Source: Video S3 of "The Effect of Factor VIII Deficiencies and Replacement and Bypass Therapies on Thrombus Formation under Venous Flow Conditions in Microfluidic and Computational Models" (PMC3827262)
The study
The authors perfuse human whole blood from healthy controls and from people with hemophilia A (low coagulation factor VIII, FVIII) through microfluidic channels over glass coated with type I fibrillar collagen and lipidated tissue factor, and follow platelets and fibrin(ogen).

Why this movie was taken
It is one of four movies covering a control and mild, moderate and severe FVIII deficiency. This one is moderate hemophilia (FVIII activity 3.1% of normal pooled plasma). Blue: platelets, labelled with Pacific Blue anti-CD41 antibody. Green: Alexa Fluor 488-labelled fibrinogen added to the blood, reporting fibrin(ogen). Recalcified blood; wall shear rate 100 s−1 (venous); tissue factor 2.3 fmol/cm2. Flow runs from top to bottom. Inverted fluorescence microscope, 40X, at the upstream edge of the coated patch; single panel. Printed clock from 11 s to 4 min 51 s, 18 frames, about 16 s apart on average (methods state 10 s). Scale bar 50 µm.

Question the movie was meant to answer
How do the platelet and fibrin(ogen) signals on the surface change over about 5 min of flow, and where does each appear?

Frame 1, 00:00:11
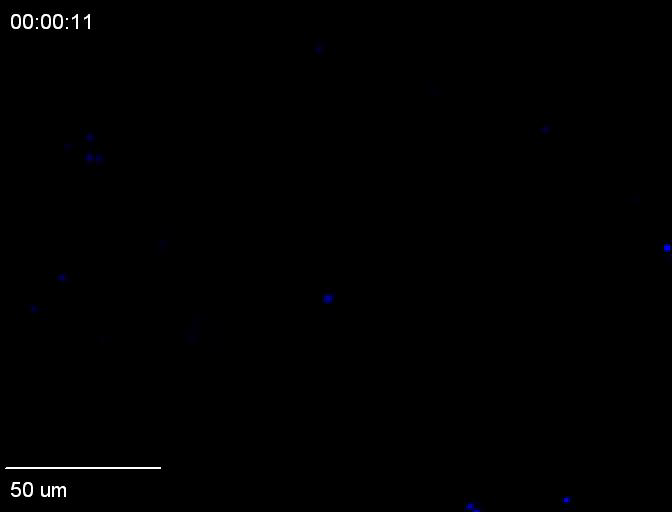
Platelets from a person with moderate hemophilia A are just beginning to settle on a surface that mimics an injured vein wall. From other work, collagen captures platelets through bound von Willebrand factor, α2β1 and GPVI, and GPVI signalling activates them. They then open αIIbβ3 (the integrin containing CD41), bind fibrinogen and recruit further platelets. In parallel, tissue factor with FVIIa generates FXa and FIXa at the surface. FIXa needs FVIIIa as its cofactor on activated platelet membranes to make the burst of FXa, and so the thrombin, that turns fibrinogen into fibrin. With FVIII at 3.1%, that amplification step should be weak, while adhesion to collagen should be largely spared. The experiment asks whether platelets accumulate without a matching fibrin network, while flow keeps delivering cells and washing away soluble enzymes.

At 11 s, about a dozen CD41-labelled spots, each 2–3 µm across, lie scattered over otherwise bare surface, mostly as single platelets with a few close neighbours. The fainter ones may be only loosely held or passing just above the surface; one frame cannot tell. No fibrin(ogen) signal is detectable, even on platelets, so neither substantial fibrinogen binding nor fibrin formation is visible yet.

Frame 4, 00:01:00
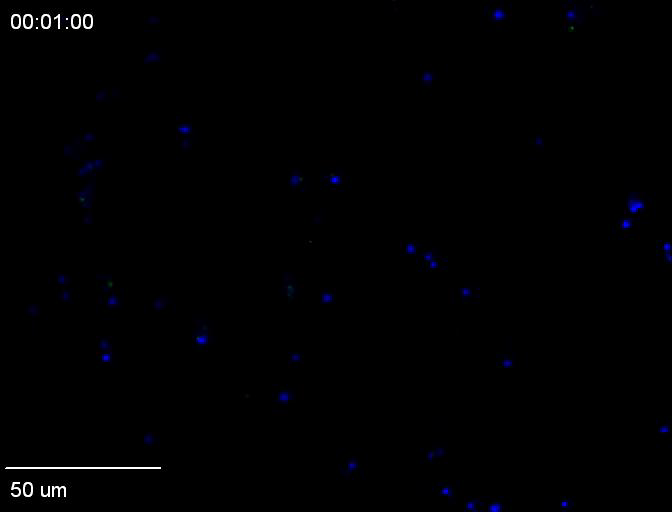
Platelets are now adhering steadily, from about a dozen at 11 s to roughly 40 at 1 min. Most hold their positions against flow once they arrive, which indicates firm attachment to collagen. Several faint platelets from the first frame are still in place, so dimness did not mean loose contact. One near the upstream side was lost by 44 s, and another crept about 4 µm downstream, so some bonds are still weak or reversible.

Most arrivals land singly, but a few join earlier platelets: a compact cluster appears by 44 s and gains a close downstream neighbour by 1 min. This probably marks early recruitment through activated αIIbβ3 and released ADP or thromboxane, though chance landing on the same collagen fibre could also place them together.

Fibrin(ogen) first appears at 28 s as tiny puncta, mostly on or beside platelets. Without fibres, these could be fibrinogen bound to αIIbβ3 or collagen, or small fibrin deposits; the label cannot distinguish them.

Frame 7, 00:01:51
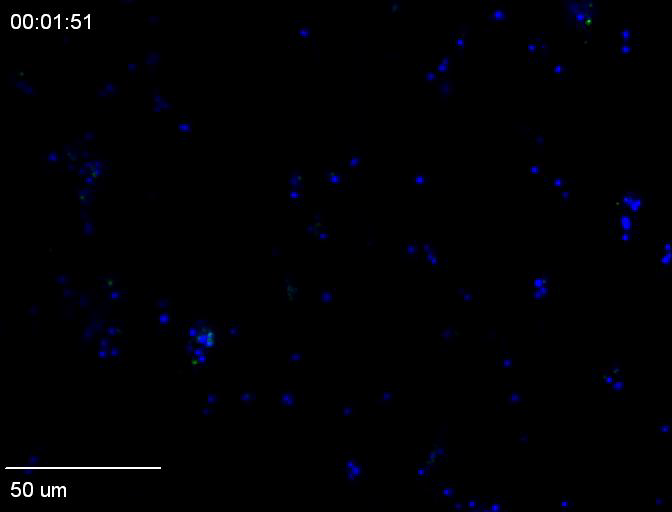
Platelet accumulation is speeding up and shifting from single adhesion toward aggregation: the number attached more than doubles, from about 40 to about 100, and roughly half of the arrivals settle within 5 µm of platelets already there, far more than random landing would give. One compact cluster extends downstream as a short chain by 1:18, then barely grows. Released ADP and thromboxane carried by flow probably favour capture there, as does slower flow in the cluster's lee. A group of about four appears between 1:35 and 1:51, so its members arrived in quick succession or as a small preformed aggregate. Attachment is still reversible for some, since one platelet present at 1:35 is gone 16 s later.

Fibrin(ogen) builds up most strongly in one cluster, first clearly at 1:18 and then brighter as platelets join, until that site holds about a quarter of the signal in view; the rest is scattered puncta. The chain-forming cluster, with a similar platelet signal, has only a faint punctum beside it, so platelet density alone does not set the signal. Local activation, thrombin or tissue factor may differ. No fibres extend from any cluster, consistent with weak thrombin generation, though it is still early.

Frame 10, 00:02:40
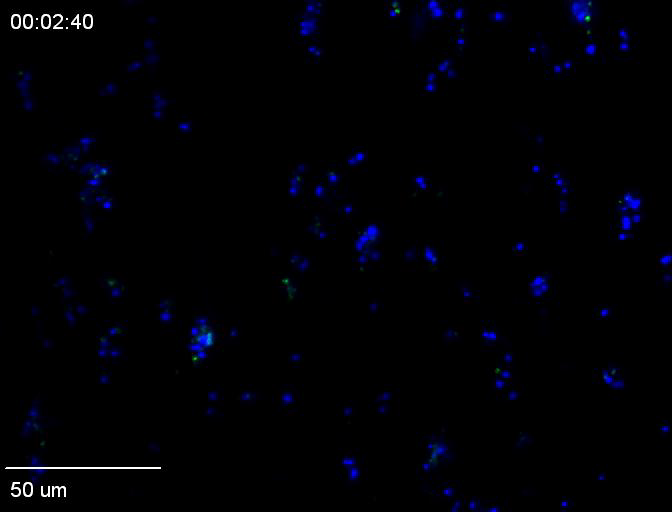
Platelet recruitment is now mostly building clusters, while fibrin(ogen) stays sparse. About 150 platelets are attached, up from about 100; arrivals keep the earlier pace, but more spots disappear or merge than before. Several platelets lie together on surface that was bare at 1:51: a group lands by 2:07, then gains bright platelets, mainly at its upstream end, by 2:40. Growth is therefore not confined to a cluster's lee; arriving cells probably also bind the exposed upstream face through fibrinogen or von Willebrand factor bridges.

Fibrin(ogen) roughly doubles, but locally. It increases as one downstream cluster gains platelets, while the compact four-platelet group from 1:51 and the new cluster carry little. A faint patch with only dim CD41 signal, present since 44 s, gains a bright punctum at its upstream end by 2:24, so a dense aggregate is not required; fibrin(ogen) may sit there on collagen, near tissue factor or on platelet remnants, which the matching outline of the dim CD41 signal would suit. Still no fibres extend between deposits, which fits thrombin limited by low FVIII, though this movie does not measure thrombin.

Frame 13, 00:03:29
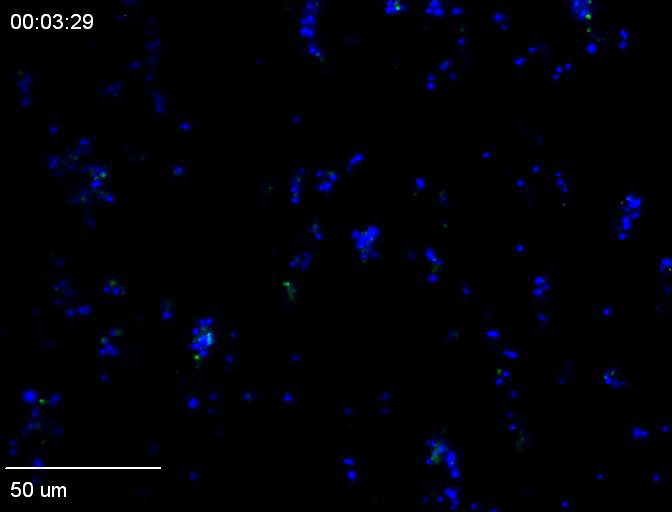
Platelets keep enlarging existing clusters while fibrin(ogen) advances mostly as scattered puncta, with one clear exception: the deposit in the cluster farther downstream more than doubles. That cluster also gains a column of platelets beside and below the deposit by 2:56. The central cluster broadens late in the interval. Not all contacts hold: at least two single platelets are lost by 2:56, and the compact four-platelet group loosens.

Two bright platelets and a fibrin(ogen) punctum appear together by 2:56 at the upstream end of a dim group, then stay. They may have arrived as a small preformed aggregate already carrying fibrin(ogen), so not every deposit need form in place. Elsewhere platelets join existing puncta, by 2:56 at one site and by 3:29 at another, possibly binding fibrin(ogen) through αIIbβ3. That is not sufficient, because the punctum on the patch with dim CD41 signal still gains no bright platelet.

The cluster with the strongest fibrin(ogen) barely changes, and no clear fibres bridge clusters after 3.5 min. Weak FVIII-dependent thrombin generation would explain this, though fibrinogen binding without much fibrin remains possible.

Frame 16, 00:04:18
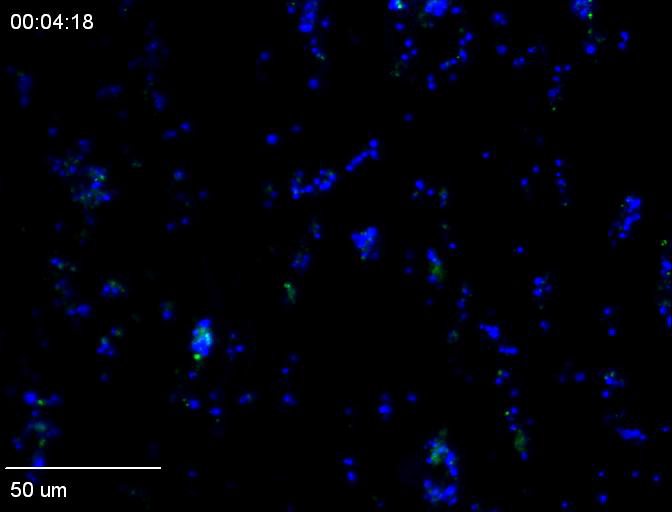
Platelets keep joining one another, and fibrin(ogen) is beginning to spread from puncta into small patches, doubling its total signal. A pair of platelets becomes a chain of about five: one lands just upstream by 3:45, a second beside it by 4:02, and the gap is filled by 4:18. Other arrivals bridge two neighbouring clusters over the last 16 s. Both lines run obliquely to flow, so they probably follow collagen fibres rather than a wake, although collagen is not labelled. The chain carries almost no fibrin(ogen), so platelet recruitment does not require a dense deposit.

The cluster richest in fibrin(ogen) becomes denser by 4:02, through infilling, contraction or both, and its fibrin(ogen) doubles. A short tail from the punctum at its downstream edge reaches toward a platelet that arrives by 4:02. Between platelets elsewhere, fibrin(ogen) brightens steadily into a diffuse patch, and another grows beside a downstream string of platelets. In the large downstream cluster a faint strand several micrometres long appears by 4:02 and persists, the best candidate so far for a fibrin fibre. Gradual growth in place suggests local fibrin deposition, though fibrinogen binding could contribute. With no fibres linking separate clusters, weak thrombin generation remains plausible.

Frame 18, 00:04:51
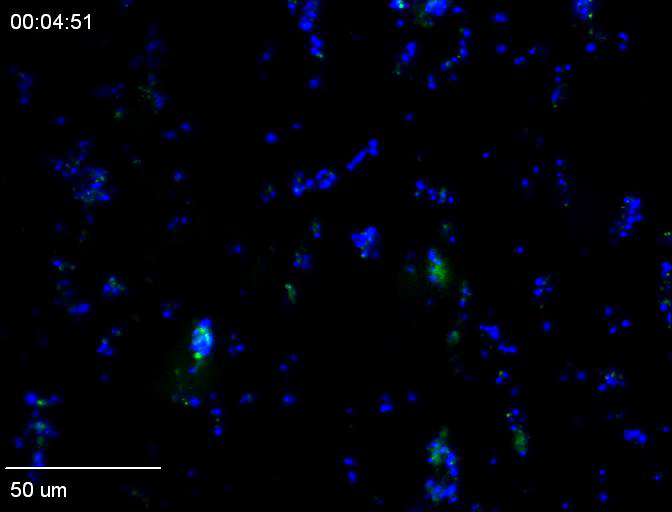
Platelet clusters are now mainly rearranging, with few lasting additions (covered area up about 3%), while fibrin(ogen) signal rises by half. Platelets still arrive, but losses nearly cancel them: bright platelet signal added to one fibrin(ogen)-bearing group at 4:34 is gone by 4:51. Small neighbouring groups draw into tighter units, probably by αIIbβ3-linked contraction or shifts under drag. Contraction has direct support below the cluster richest in fibrin(ogen): the platelet at the end of its tail moves about 1.3 µm upstream, against flow, while nearby single platelets stay put. The tail brightens over the same time, so it may be a fibrin tether on which the cluster pulls.

The diffuse patch beside a platelet group brightens and widens sharply in the last 16 s, continuing its earlier growth. Fibrin(ogen) also appears among dim platelets nearer the upstream edge that carried almost none. The broad haze around the patch and the richest cluster is less certain, because a similar glow elsewhere at 4:34 vanished, as out-of-focus material passing overhead would.

After nearly 5 min platelets have aggregated across the field, but fibrin(ogen) remains patchy, without a fibre network. The healthy-control movie shows fibres across its field by 3:20, so the deficit here fits weak FVIII-dependent thrombin generation, from one recording each.

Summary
Platelets from a person with moderate hemophilia A adhere to a collagen and tissue factor surface, then recruit one another, while fibrin(ogen) lags and stays local. From other work, collagen captures and activates platelets, αIIbβ3 links them, and FVIIIa on their membranes amplifies the thrombin that makes fibrin. About a dozen platelets are attached at 11 s, roughly 40 at 1:00, 100 at 1:51 and 150 at 2:40; the covered area then doubles again by 4:18 and levels off. Growth shifts from single adhesion to clusters, some extending downstream, others gaining platelets upstream or obliquely to flow. Some platelets detach throughout. Fibrin(ogen) appears at 28 s as puncta, is strongest in one cluster from 1:18, and doubles between 3:29 and 4:18 as puncta widen into patches. By 4:51 clusters are tightening, one platelet below the richest cluster has been drawn upstream, and one patch has brightened sharply. A faint strand forms inside one cluster from 4:02, but no fibre network. Weak FVIII-dependent thrombin generation probably explains this, but thrombin was not measured.

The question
The movie answers when and where well. Platelet signal rises from 11 s to about 4:18, as scattered singles and then increasingly within clusters, reaching about 7% of the field. Fibrin(ogen) is absent at 11 s, sparse at 1:51 and covers only about 2% at 4:51, nearly all of it within 3 µm of CD41 signal, though one site has only dim CD41. At a similar time the study's other movies show fibrin(ogen) over nearly the whole field (control) and over a third (mild), against under 1% (severe). Platelets cover about 13% in control and mild, so the platelet deposit here is also about half as large, a smaller deficit than fibrin's. Each is one recording, and display settings may differ. The label cannot separate fibrin from bound fibrinogen by itself; on a similar surface at 100 s−1 in healthy blood, blocking fibrin polymerization removed the fibrin signal but left platelets similar (PMC10787300), which favours fibrin for the larger deposits. Out-of-focus haze blurs the last increase.

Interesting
1. Clusters with similar platelet signal differ greatly in fibrin(ogen), clearly so at 1:51. A minority of platelets may become procoagulant, or tissue factor may be uneven. The difference is clear; the cause is a guess. Annexin V or lactadherin, a thrombin sensor and labelled tissue factor would test this.

2. A fibrin(ogen) deposit with only dim CD41 signal is faint from 0:44, gains a bright punctum by 2:24 and lasts to 4:51 without gaining a bright platelet. It may be fibrin made near tissue factor, fibrinogen on collagen, or deposit on platelet remnants. I am confident it persists, but unsure of its identity. Fibrin-specific antibody, thrombin inhibition and collagen imaging would distinguish these.

3. Fibrin(ogen) growth steepens late, and a patch beside platelets expands in the last 16 s. This could mark delayed local thrombin passing a threshold: the control passes the same coverage before 1:42. I am sure of the rise, less so of the final jump, seen in one frame, or of the cause. Longer confocal recording, with and without added FVIII or a thrombin inhibitor, would test it.

4. Between 4:02 and 4:51 a platelet below the richest cluster moves about 2 µm upstream along a fibrin(ogen) tail. I am confident of the motion; contraction through a fibrin tether is the likely reading. A myosin inhibitor such as blebbistatin would test it.

